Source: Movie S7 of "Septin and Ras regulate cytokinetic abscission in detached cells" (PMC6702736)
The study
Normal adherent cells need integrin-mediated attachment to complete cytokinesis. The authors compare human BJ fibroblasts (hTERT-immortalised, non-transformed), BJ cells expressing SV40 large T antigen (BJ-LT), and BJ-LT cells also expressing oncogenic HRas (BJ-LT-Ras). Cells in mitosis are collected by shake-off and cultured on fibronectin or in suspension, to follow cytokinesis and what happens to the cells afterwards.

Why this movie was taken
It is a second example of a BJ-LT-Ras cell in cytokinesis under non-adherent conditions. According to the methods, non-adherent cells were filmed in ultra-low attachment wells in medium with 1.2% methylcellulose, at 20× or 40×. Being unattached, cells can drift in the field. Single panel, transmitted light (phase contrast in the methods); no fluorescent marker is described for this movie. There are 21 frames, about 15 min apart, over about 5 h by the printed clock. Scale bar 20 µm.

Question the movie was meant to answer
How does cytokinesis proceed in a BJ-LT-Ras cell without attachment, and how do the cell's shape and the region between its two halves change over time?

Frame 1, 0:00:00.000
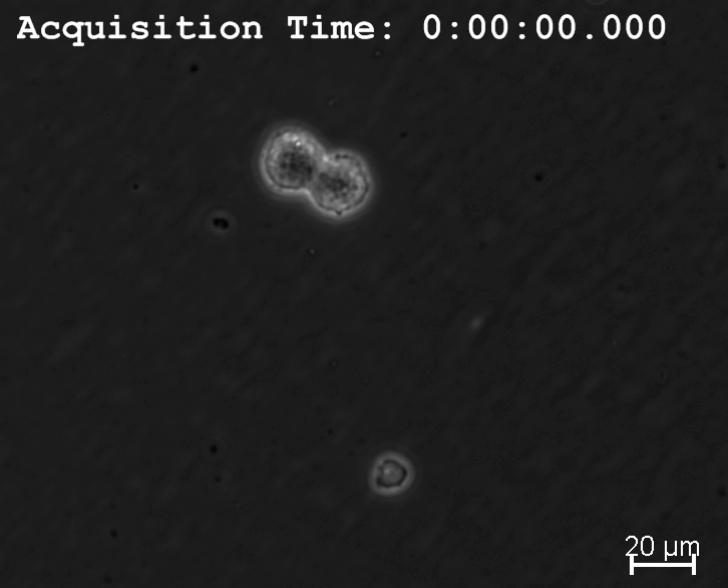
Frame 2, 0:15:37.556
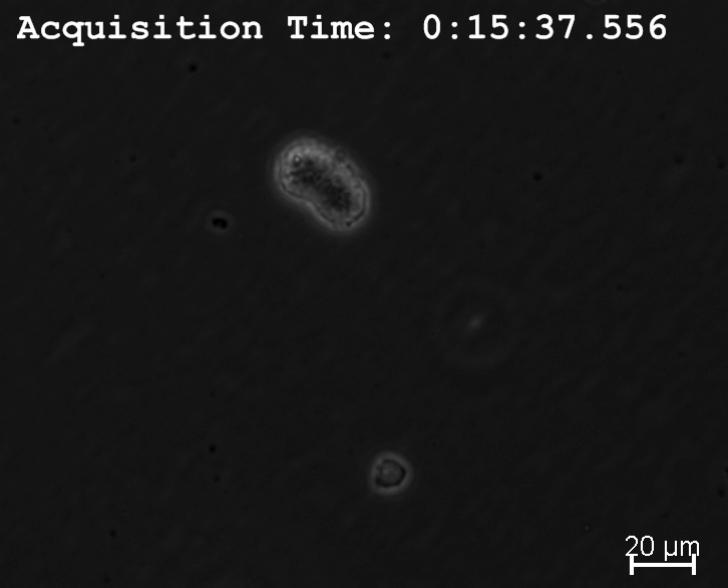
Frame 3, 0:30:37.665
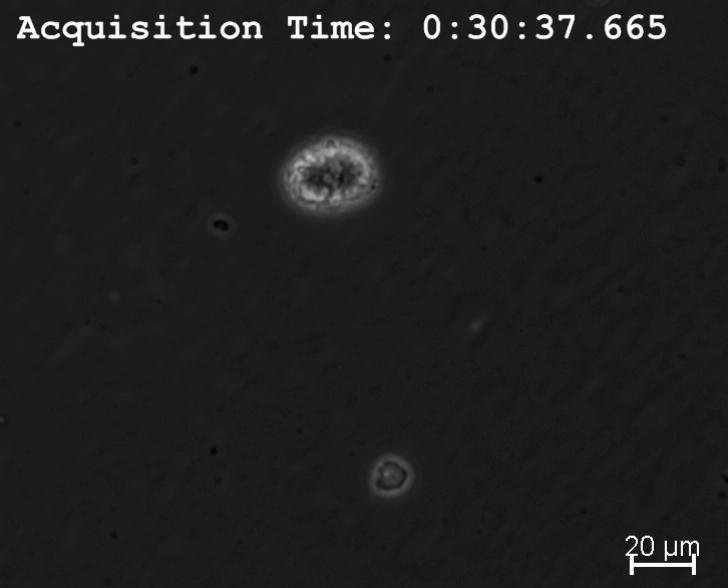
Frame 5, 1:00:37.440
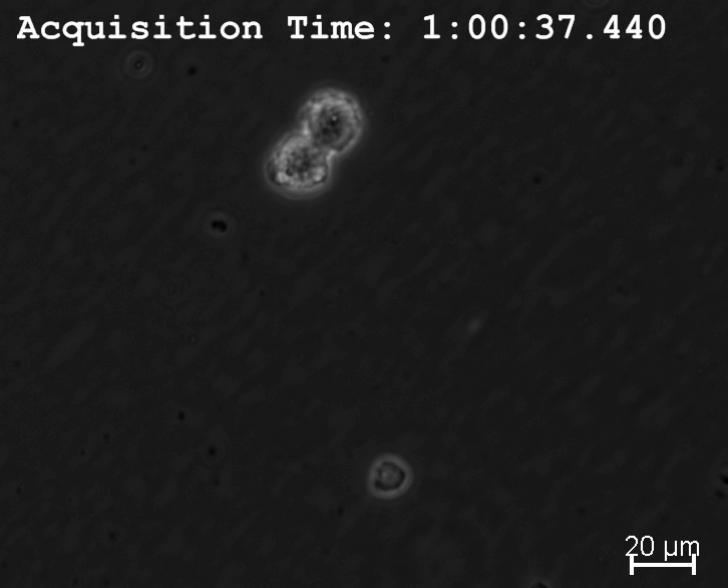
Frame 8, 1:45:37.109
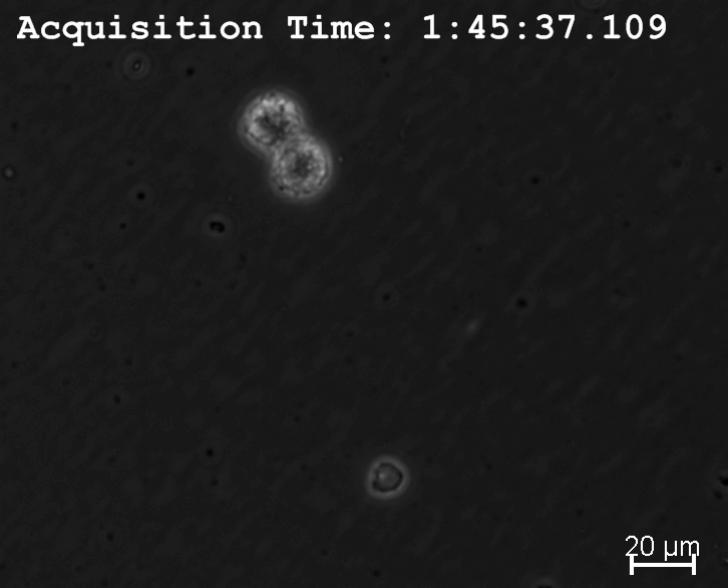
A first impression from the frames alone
Two full cycles of waist loss and waist recovery, too complete to be tilt alone. Seen: dumbbell (frame 1), bean to oval to notchless ellipse (2-4), dumbbell (5-8), closing up (9-10), notched or straight capsule and wedge (11-14), sharp dumbbell (15). Geometry check using the notes' approximate sizes: two rigid spheres about 20 µm wide seen tilted at a total length of 31-32 µm should still show a waist near 16-17 µm. Frames 4 and 12 have almost no waist at that length, so the halves probably deform. Frame 19 differs: its waist of about 15 µm at 32 µm length is close to what overlap alone predicts. So the first two closures and the third approach may be different processes. Possible causes are a ring that slackens and re-contracts, reversible compaction of two daughters, or an abortive entosis-like push of one daughter into the other. The last is a guess, prompted by entosis being known in matrix-detached cells. Recovery after hours would be unusual if the first or second closure were true furrow regression.

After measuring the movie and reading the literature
Floating daughter cells flatten together and part again
In one film of one floating Ras-transformed fibroblast, the waist between the two halves of the dividing cell fades and returns twice over about three and a half hours, and simple tilting of the pair does not explain five of the eight waistless frames.

No label, z-stack or faster film exists here, and rolling of an uneven pair was not simulated, so the mechanism is untested. The one same-genotype comparison (S6) does not show the effect.

The movie follows one Ras-transformed fibroblast dividing in suspension. The pair starts as a dumbbell, becomes a bean and a smooth oval (frames 2-4), is a sharp dumbbell at frames 5-8, closes into a capsule and wedge at frames 10-14, and reopens at frame 15. The summed depth of the two side notches swings from about 4 µm to about 1 µm and back twice; frames 4 and 12, at 0.8-0.9 µm, approach the 0.5 µm of a featureless ellipse. The bright line between the halves fades and returns with the notch, and median length is 39 µm open and 35 µm closed. The observation is confirmed in this one pair.

The pair also tumbles. I revolved the open outlines into solids and tilted them to the observed lengths. Frames 4 and 12 should keep a 2.8-4.0 µm notch; frames 2, 10 and 11 also fall short. Frames 3, 13 and 14 lie close to what tilt permits, so tilt fails for 5 of 8 closed frames. Blur fails as well. Frames 18-19 fall slightly below the tilt range too, which suggests a modest model bias and does not support the reader's claim that frame 19 is overlap alone.

The best reading is that two rounded halves flatten against each other and round up again. Early incomplete furrowing may contribute to the first closure. The second follows a clear dividing line, and the reopening comes when the paper finds no midbody and, in 80% of such cells, no septin enrichment; a re-contracting ring is then unlikely, though this pair was not stained. Nothing suggests entosis.

Two sustained cycles appear in none of the four other suspension movies. The other Ras pair keeps its waist for about 1.6 h. A BJ cell without Ras shows a similar range of notch depth, but erratically, which could be rolling of a bean-shaped cell. The behaviour cannot be tied to Ras.

The source says daughters stay in close contact and calls this cell similar to S6; Figs 1-5 do not show the reversal. The nearest opened paper already warns that a suspended pair can look regressed without being so. What remains is a live reversal in one pair, and a caution that outline alone cannot score furrow regression in floating cells.

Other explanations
(1) Orientation, defocus and non-round geometry without real deformation, about 30%. FOR: the pair changes angle throughout; f9, f15 and f19 look tilted, lobes in different focus; f3, f13, f14 near tilt; f2 and f11 one-sided; S3 fluctuates over a similar range and looks bean-like; roll plus tilt of a pair with uneven grooves was not simulated. AGAINST: simple tilt and blur fail for 5 of 8 closed frames; length also shortens, so roll alone is not enough.
(2) A furrow that truly opens and re-ingresses, at least in the first closure, about 17%. FOR: f1's line is weaker than in f6-7 and its furrow may have been incomplete; regression is possible at early stages (PMC5823655). AGAINST: the second closure follows a clear line in f6-7; the source finds no midbody and diffuse anillin at 3 h, so no ring is expected at f15 (3 h 30 by the clock). That is population data, not this pair.
(3) Abortive entosis, about 2%. No crescent or internalised cell seen.
(4) Splice or identity error, about 1%. One continuous track.

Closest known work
Nearest opened: PMC5823655 (opened in part; same group). Same: suspended fibroblast pairs that look regressed but are not; regression only before late ingression; warns that divided, bridged and regressed pairs are hard to tell apart. Differs: BJ cells without Ras, mostly fixed or re-plated, no repeated loss and return. What is left as new: the reversal itself, seen live twice in one pair.
PMC6702736 (opened; source): same cells, daughters stay apposed, regression treated as one-way; no cycles.
Opening text in search results only, not opened: PMC3741384 (multilobular cells in suspension) and PMC12191188 (mesenchymal stem cells dividing in suspension; reversals unchecked); PMC4275901 (myosin forces deform suspended fibroblasts); PMC8982894 (periodic contractions in blastomeres); PMC5505699 (mitotic entosis), a check.
Ten searches, limited to open-access titles and abstracts, returned no title or opening describing this reversal in a suspended fibroblast pair.

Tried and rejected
Waist/lobe ratio: saturates at 1.00 with one-sided notches and did not separate f4 from f19 at the loose threshold; replaced by summed hull depth. Simple tilt: fails for f2, f4, f10-12 only. Defocus: fails. Area and volume of revolution: not discriminating. Automated notch in S6 and single S5 frames: unreliable, segmentation caught part of the cell; S6 judged by eye. S8 begins already spread. My earlier wording that S3's notch changes are weaker was wrong: the range is similar, the pattern erratic. My earlier 'roughly 2-h cycles' is withdrawn.

